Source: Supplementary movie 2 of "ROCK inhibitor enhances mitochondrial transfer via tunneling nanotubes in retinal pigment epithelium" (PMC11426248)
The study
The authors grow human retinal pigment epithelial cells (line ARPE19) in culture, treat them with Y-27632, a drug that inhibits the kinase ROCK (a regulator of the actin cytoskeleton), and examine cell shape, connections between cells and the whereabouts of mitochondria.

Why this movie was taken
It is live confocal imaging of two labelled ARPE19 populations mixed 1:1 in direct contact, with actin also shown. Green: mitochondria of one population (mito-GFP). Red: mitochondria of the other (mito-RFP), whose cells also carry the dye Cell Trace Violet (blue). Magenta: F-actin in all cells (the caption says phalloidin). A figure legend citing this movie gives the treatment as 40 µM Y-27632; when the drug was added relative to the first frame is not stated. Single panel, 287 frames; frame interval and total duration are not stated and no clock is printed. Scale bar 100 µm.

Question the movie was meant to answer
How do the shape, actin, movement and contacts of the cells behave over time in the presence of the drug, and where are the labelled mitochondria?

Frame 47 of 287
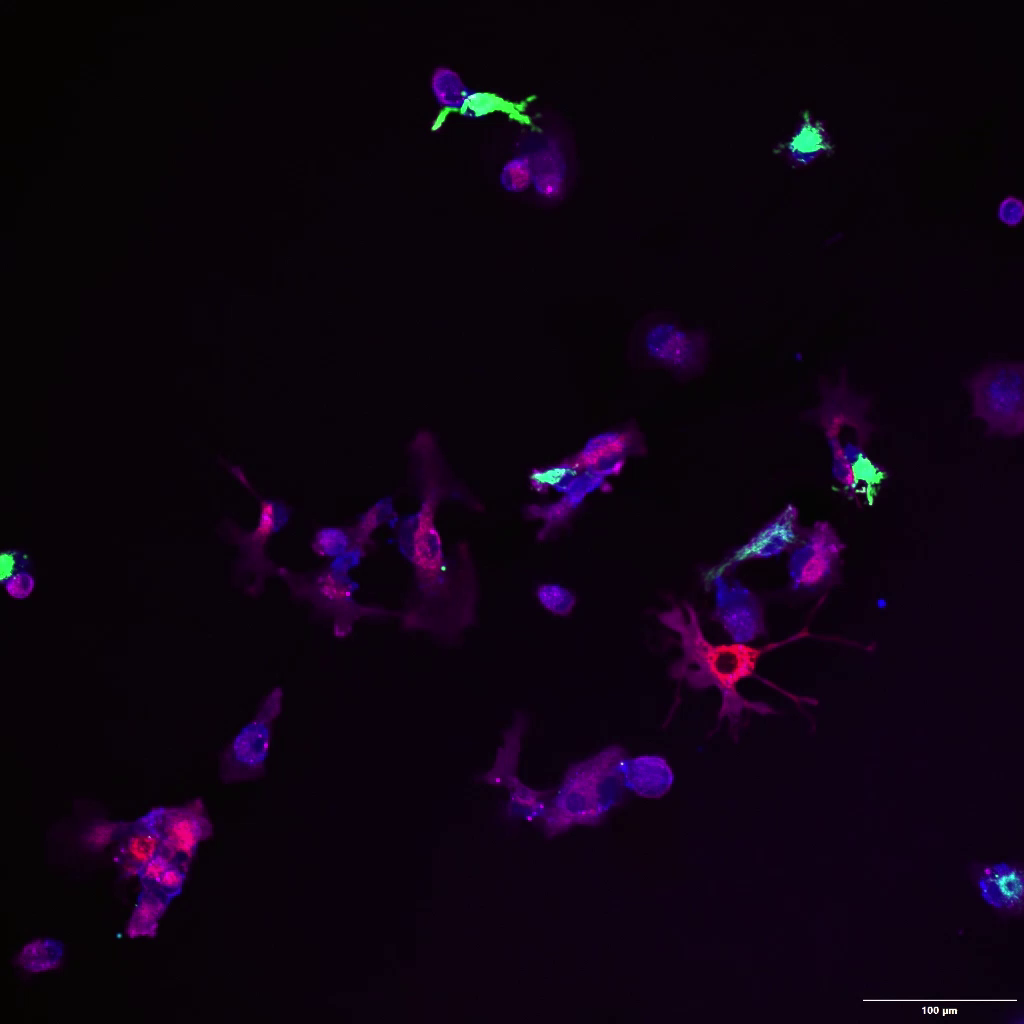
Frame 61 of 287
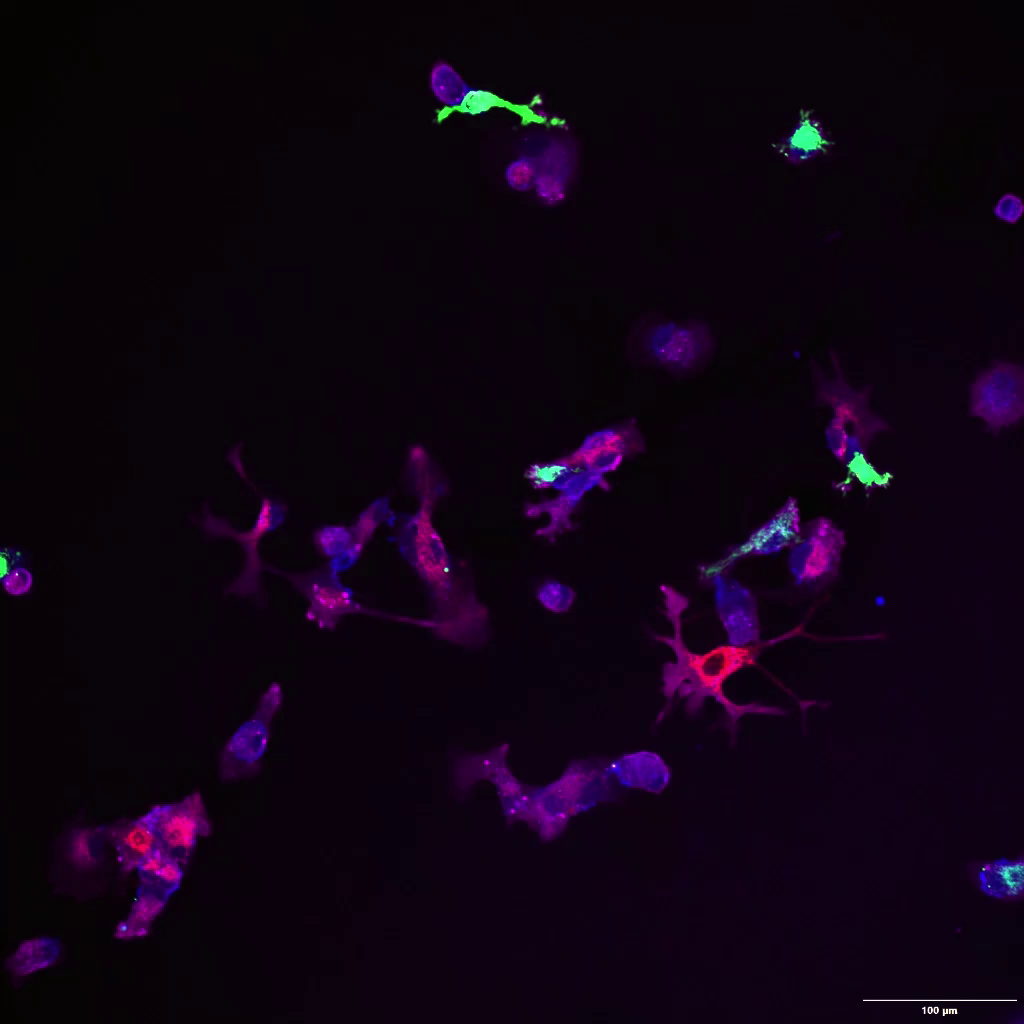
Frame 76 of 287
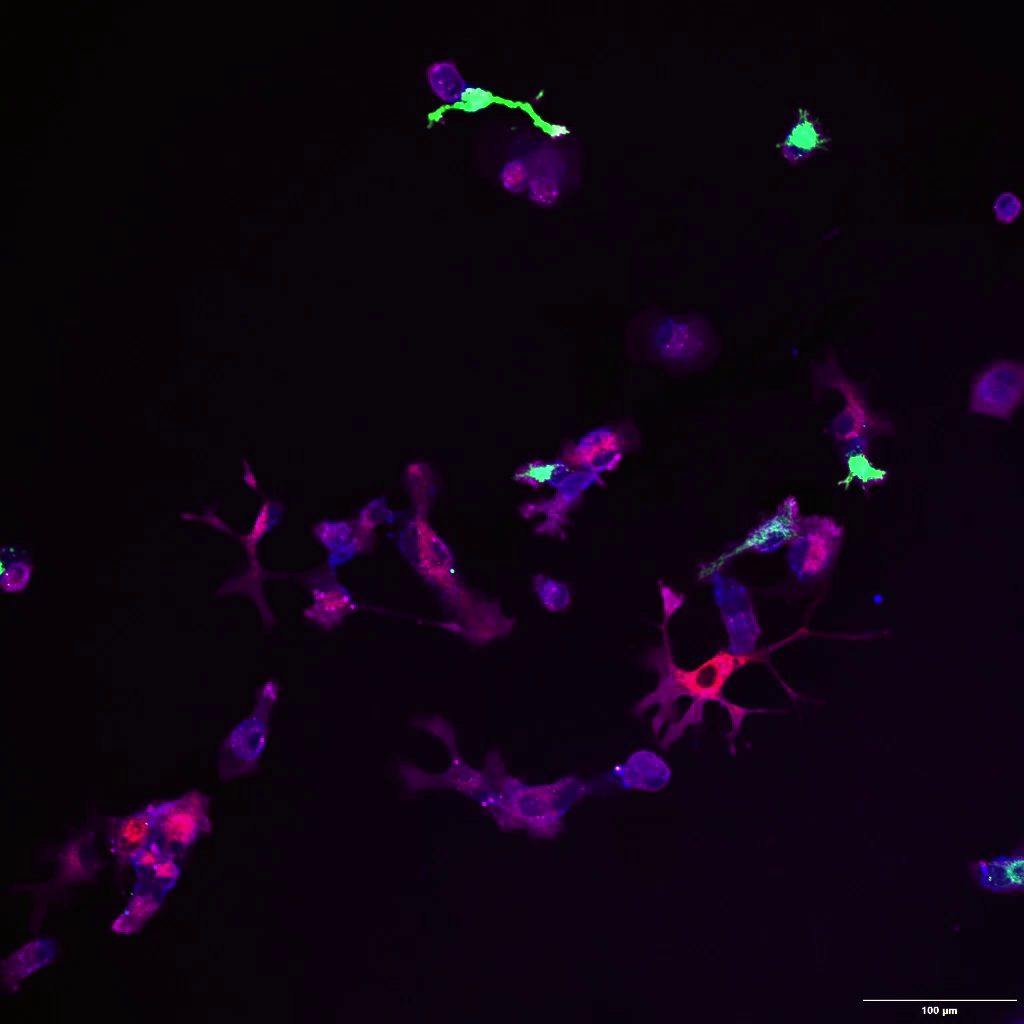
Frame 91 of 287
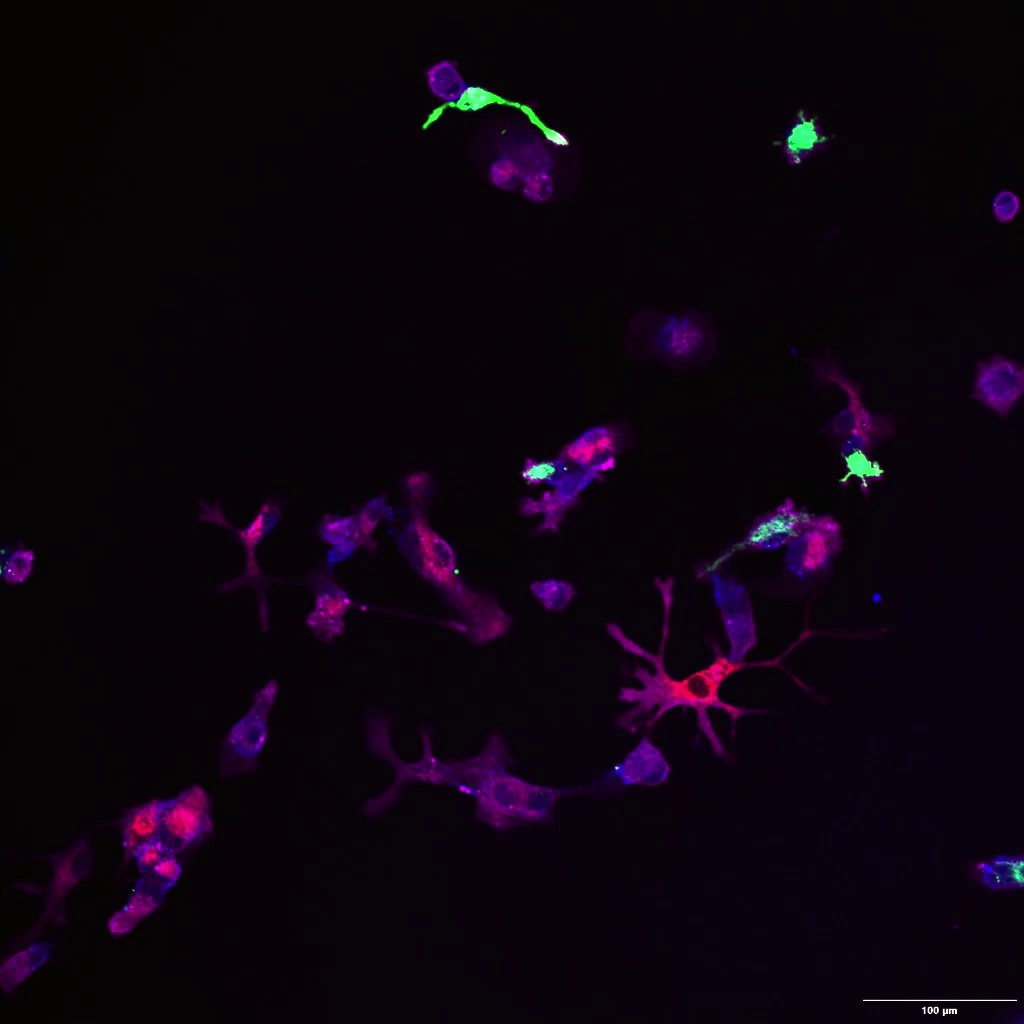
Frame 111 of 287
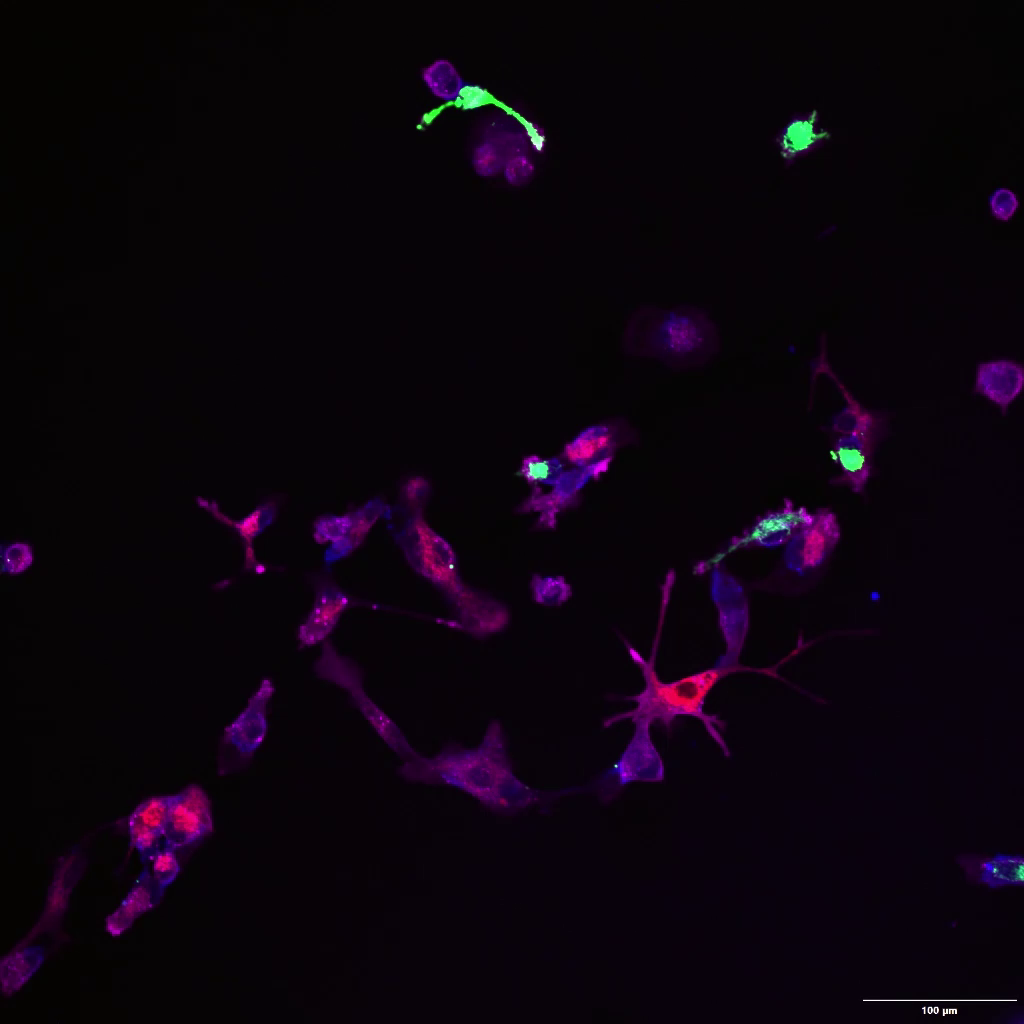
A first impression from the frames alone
Mito-GFP speck moves with a mito-RFP neighbour after broad contact. Seen: specks gather where the two cells press together. One then lies within the neighbour's outline, travels with it up to about 19 µm from the mito-GFP mass, and ends near the border when the cells meet again. Known: retinal pigment epithelial cells are strong phagocytes. Inference: trogocytosis-like nibbling or engulfment at a broad contact is as plausible as organelle transfer, and would not need long arms.

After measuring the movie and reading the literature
A green speck rides with a red-labelled neighbour
In one pair of touching eye cells, a tiny green speck moves along with the red-labelled cell for part of the movie, but its entry is never seen and other red cells carry similar specks far from any visible green cell, so how it got there cannot be told.

Whether this speck lies inside the red cell, and how it arrived, cannot be tested here: there is no z-stack, donor-membrane label or lysosome marker, and no entry is seen. What can be said rests on one speck in one cell pair.

The speck is real. Movie 1 is the same recording with bright field in place of actin (shift 0.2 px or less), and the speck is in both. Its Cr colour excess resembles that of 39 mito-GFP specks near donors and differs from 2,348 red peaks, although its Cb is less green than the donor specks'. It is followed from frame 62 to 150 and reaches 18.9 µm from the mito-GFP mass at frame 76.

For frames 64-108 it moves sideways with the red cell's texture (r = 0.98; +14 px against +15) while the donor moves the other way (-15). The vertical match is poorer (r = 0.62; +2 px against -6). After frame 108 the coupling is weak. So it is probably in or on the red cell for that first interval, but a donor process above or below is not excluded.

Parts of the first account fail. The speck cannot be linked to the cluster at the contact: it fades in at frames 58-62, 15-16 µm from the mass, while a separate border speck persists to frame 66. Bright field shows the donor's round body beyond its mitochondria, so the gap is nearer 9 µm by eye, and many contact specks are probably the donor's own. Late in the track several specks are present, so the final one may differ.

The main caution is elsewhere in the field. By frame 5, four green puncta lie on or at the edge of red cells at three sites, 96-234 µm from any green mass in view. A fifth, free particle is met by a red cell at frames 52-58 and then lies over it. Such puncta may come from earlier transfer or unseen donors, but they show that a green speck in a red cell need not come from the cell it now touches.

No independent repeat was found: Movie 1 is the same event, none was tracked in Movie 3, and one drug-free pair in Movie 4 showed no speck by eye.

The paper counts such puncta as transfer, shows contact is needed, and credits nanotubes. I did not open Figure 5 or 6, which also draw on Movie 2. Organelle exchange in ARPE-19, with phagocytosis as one possible step, was published in 2012. What is left is a scoring caution, not a mechanism.

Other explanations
1. Pre-existing or scavenged green material (0.35). For: by frame 5, 4 green puncta lie on or at the edge of red cells at 3 sites, 96, 143, 196 and 234 µm from any mito-GFP mass in view; a fifth, free particle (239 µm) is met by a red cell at about frames 52-58 and lies over its body by frames 64-76. Against: the target is smaller and dimmer; a donor is adjacent. These puncta could themselves stem from earlier transfer or donors out of view.
2. Contact organelle transfer or short bridge (0.27). For: the paper finds transfer nearly undetectable across a 0.4 µm filter. Against: no bridge resolved.
3. Trogocytosis or engulfment (0.15). For: RPE phagocytosis (established knowledge). Against: no cup, donor membrane or lysosome evidence.
4. Donor process over or under the red cell (0.15). For: no z-stack; Movie 3 shows processes crossing recipients; weak coupling after frame 108 and in net y. Against: donor goes the opposite way in x, no green or actin link seen.
5. Compression, bleed-through or autofluorescence (0.05). For: weaker Cb than donor specks. Against: negative Cr in both renderings and persistence.
Other: 0.03.

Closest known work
Nearest opened: PMC3310865 (read by keyword). Same: ARPE-19 co-culture, mitochondria seen in nanotubes, about 24% of acceptor cells gain DiD-labelled endocytic organelles in 24 h, and a phagocytosis model named among possible crossing steps. Differs: no ROCK inhibitor, endpoint counts, other label. PMC11426248 (source, opened): same movie; counts such puncta as contact-dependent transfer and credits nanotubes. Left as new: only the path of one speck and a scoring caution, neither a new mechanism. PMC7330858 (keyword search of full text gave no match for contact or engulfment): abstract covers MSC mitochondria passing to ocular cells. PMC3022012 (abstract only): submicron puncta reach macrophages soon after contact. PMC12716991 (abstract only): low target tension favours macrophage trogocytosis; a lead, not a test.

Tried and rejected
Compression or red-peak artefact: unlikely by Cr in both renderings, though Cb is weaker than in donor specks (a check, its first version, returned no output). Movie 1 as independent confirmation: rejected, same acquisition. Origin in the visible contact speck: not supported, both coexist to frame 66. 19 µm as the gap between donor and speck: replaced by about 9 µm, eye estimate. Blue as proof of recipient identity: not used, the donor's body also looks blue. Co-movement through the whole track: rejected after frame 108. Literature searches for mitochondrial trogocytosis in RPE and ROCK inhibitor with RPE phagocytosis: no direct match in the titles and abstracts returned.

